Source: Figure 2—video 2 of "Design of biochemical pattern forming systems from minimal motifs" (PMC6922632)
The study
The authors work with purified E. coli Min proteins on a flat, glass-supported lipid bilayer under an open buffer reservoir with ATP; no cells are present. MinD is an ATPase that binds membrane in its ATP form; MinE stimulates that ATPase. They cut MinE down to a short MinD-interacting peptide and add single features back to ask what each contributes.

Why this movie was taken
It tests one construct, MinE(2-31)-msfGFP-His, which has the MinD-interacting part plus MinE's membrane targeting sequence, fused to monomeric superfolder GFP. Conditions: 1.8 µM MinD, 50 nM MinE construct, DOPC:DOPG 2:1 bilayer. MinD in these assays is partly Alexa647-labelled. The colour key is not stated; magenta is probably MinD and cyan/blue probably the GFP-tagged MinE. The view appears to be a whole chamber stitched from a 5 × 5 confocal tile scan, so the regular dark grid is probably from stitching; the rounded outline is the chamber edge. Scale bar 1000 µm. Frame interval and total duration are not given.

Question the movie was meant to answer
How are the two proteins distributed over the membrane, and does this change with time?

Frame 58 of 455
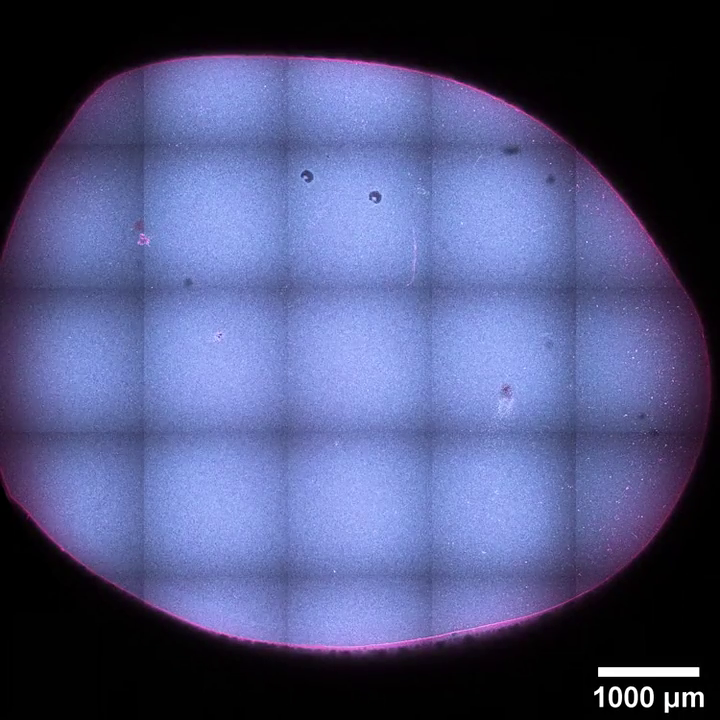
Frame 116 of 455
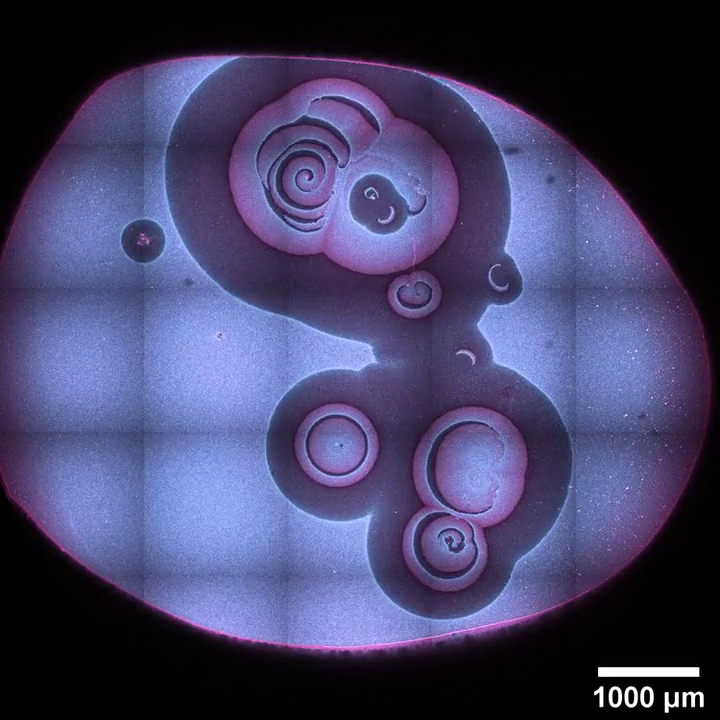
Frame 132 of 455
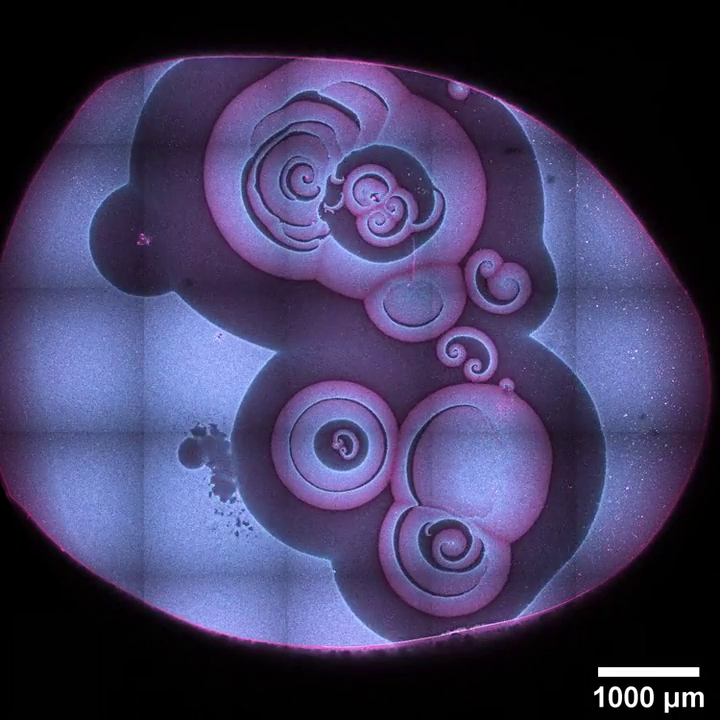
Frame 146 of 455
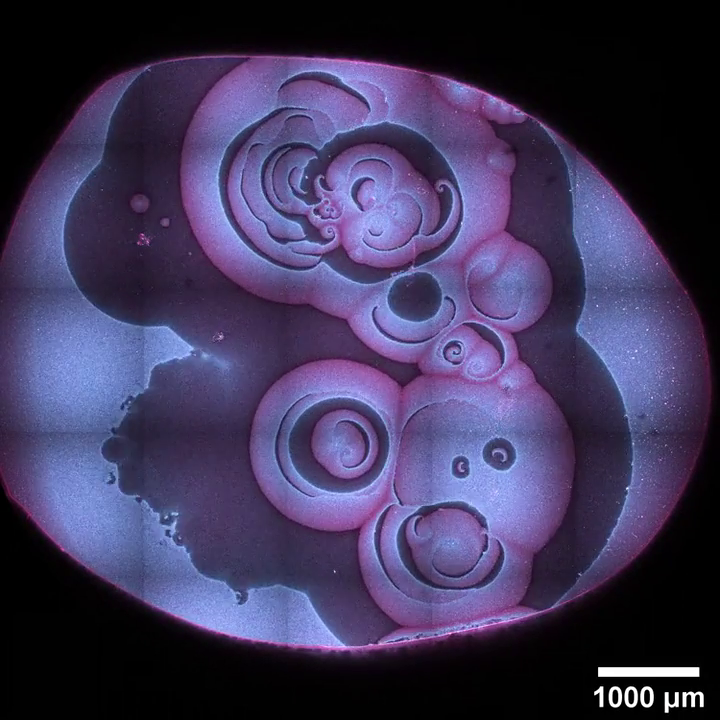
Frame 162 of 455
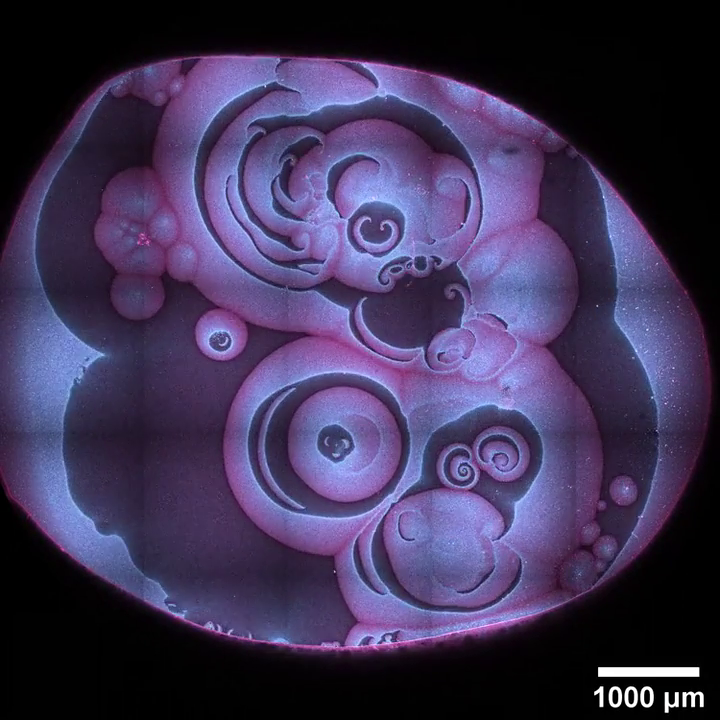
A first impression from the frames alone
Release advances by bursts of new holes in the MinD–peptide layer ahead of the front, faster than smooth fronts. Frames: many ragged holes open nearly together ahead of an intact release front, merge, and carry the cleared edge about two to three times as far as smooth fronts in the same interval. Other stretches of the same fronts stay smooth. The bursting zone moves with the edge (128-146), then smooths and slows by 162. Known: excitable or bistable media usually switch by continuous front propagation. Inference: this layer sits close to a release threshold, so small fluctuations or peptide freed nearby through the buffer set off release. It resembles rupture of a metastable film. A pre-existing patch rich in defects is the main rival.

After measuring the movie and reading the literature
Clearing protein layer breaks into holes
In two places of one chamber, a layer of two bacterial proteins on a flat membrane was released through clusters of new holes just ahead of a smooth clearing edge, so the edge briefly jumped forward; the layer had lost a few percent of one protein beforehand, but a later third cluster of holes lacked that warning sign.

MinD binds membrane and recruits MinE, which makes it let go. Here a short membrane-binding MinE peptide is used. Both proteins first cover the chamber, then spreading dark fronts release them.

Untested first: nothing in these movies tests cause. A general warning sign failed when I checked it on a third episode.

The observation holds for both reported places, the bridge and the western side of the first target. Many holes open in intact layer, grow and merge. Along a western ray the cleared edge covers 135 px in 16 frames where about 36 were expected, then returns to its old speed. Over whole burst areas the median gain is modest, 2.4-2.8 against 2.1-2.2 px per frame, and part of it is definition, since holes count as cleared. Of 70 holes, 65 open within 300 µm of cleared membrane, which includes earlier holes. Images are stored twice, halving the time resolution.

The interpretation, a layer close to a release threshold, is partly supported. In 2 of 3 episodes the probable MinD signal falls before holes open. Eight frames ahead it was below the median of equally distant sites at 11 of 11 bridge holes and 52 of 55 western holes. In the west this low state was acquired: 24 frames ahead only 5 of the first 20 sites were low. In the bridge 9 of 11 were already low, so a standing weakness there is possible.

The third episode, 13 holes at frames 252-260, goes against a MinD rule. MinD signal did not fall, while the MinE signal rose from 0.82 to 0.94. The bridge, in turn, lost both proteins together. No single measured quantity precedes all three, and the rim has high MinE/MinD without interior bursts. A threshold reached by different routes is my inference. Local clocks, peptide or MinD shortage in the buffer, and some pinned defects remain open. Reuse of sites in the second release was not significant, in a weak test. Colours are display values and their identity is inferred.

Holes also appear in 1 of 2 other movies, video 3. Video 1 mainly shows bright domains appearing.

The source paper calls these patterns chaotic; its text, Figures 2 and 3, the Figure 2 supplements and the response image give no account of the holes. The nearest paper I opened, PMC8175580, reports phase waves and signs of defect turbulence for full-length proteins. What is left as new is the description of many-point release ahead of smooth fronts with this peptide, in one chamber: a new case of a known kind.

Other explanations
1. Local clocks with a phase gradient (phase wave): each site matures on its own schedule and the front does not matter. Likelihood about 0.35 as the reason for the spatial order; it overlaps with the best reading. For: broad change precedes holes and reaches west2 later (0.968 at frame 126, 0.926 at 138); different composition changes in different episodes. Against: 65 of 70 holes within 300 µm of cleared area, weakened because earlier holes count as cleared.
2. Peptide freed nearby acts through the buffer: about 0.25. For: hazard falls with distance; green rises before the third episode. Against: green did not rise in bridge or west before holes, and most smooth fronts trigger nothing. MinD shortage in the buffer would fit the bridge and west but not the third. Untested.
3. Fixed membrane defects: about 0.15. For: bridge sites were already low in red 24 frames ahead (9/11); 5 second-cycle holes lie within 5 px of first-cycle holes against 2.1 expected; some single nucleations sit at debris. Against: western sites were not low 24 frames ahead (5/20 early); 16 second-cycle holes lie a median 9.3 px from earlier sites against 11.3 for shifted controls, p=0.20, a low-power test.
4. Stitching, bleaching or compression artefact: about 0.02. Holes grow over many time points and reseed spirals. Slow drift in display intensity could affect the 2-5% signal changes, though not the holes.

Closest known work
PMC8175580 (opened, passages), nearest: full-length Min proteins in chambers of set height show near-homogeneous oscillations, phase waves whose apparent speed depends on a phase gradient, and signs of defect-mediated turbulence. Same: large areas near in phase; apparent fronts without lateral transport. Differs: the passages read describe no hole clusters ahead of a smooth release front. Left as new: that description for the MTS peptide, with front speed, distance dependence and layer composition before release.
PMC8155659 (opened, passages): cites earlier 'burst' patterns under MinD-depleting conditions in a flow cell. Same: possible role of MinD depletion. Differs: geometry and pattern type. The original burst papers were not opened, so overlap there is possible.
PMC3854456 (opened, keyword search only): no match for holes, nucleation or bursts outside references.
PMC9883515 (listing only, checks, not opened): buffer flow sets wave direction.
PMC6922632 (source, opened): calls the behaviour chaotic only.

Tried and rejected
MinD thinning as a general warning state, claimed in my first draft: rejected, since the held-out third episode shows no red loss. Green/red ratio as a general predictor: fails in the bridge and at the rim. Green level alone: rho -0.21. Fixed-site recurrence: not significant, low power. Video 1 as a direct repeat: rejected. First hole script ran out of memory (redone in 7); first rank test kept too few holes (replaced by 18). Searches found nothing closer.

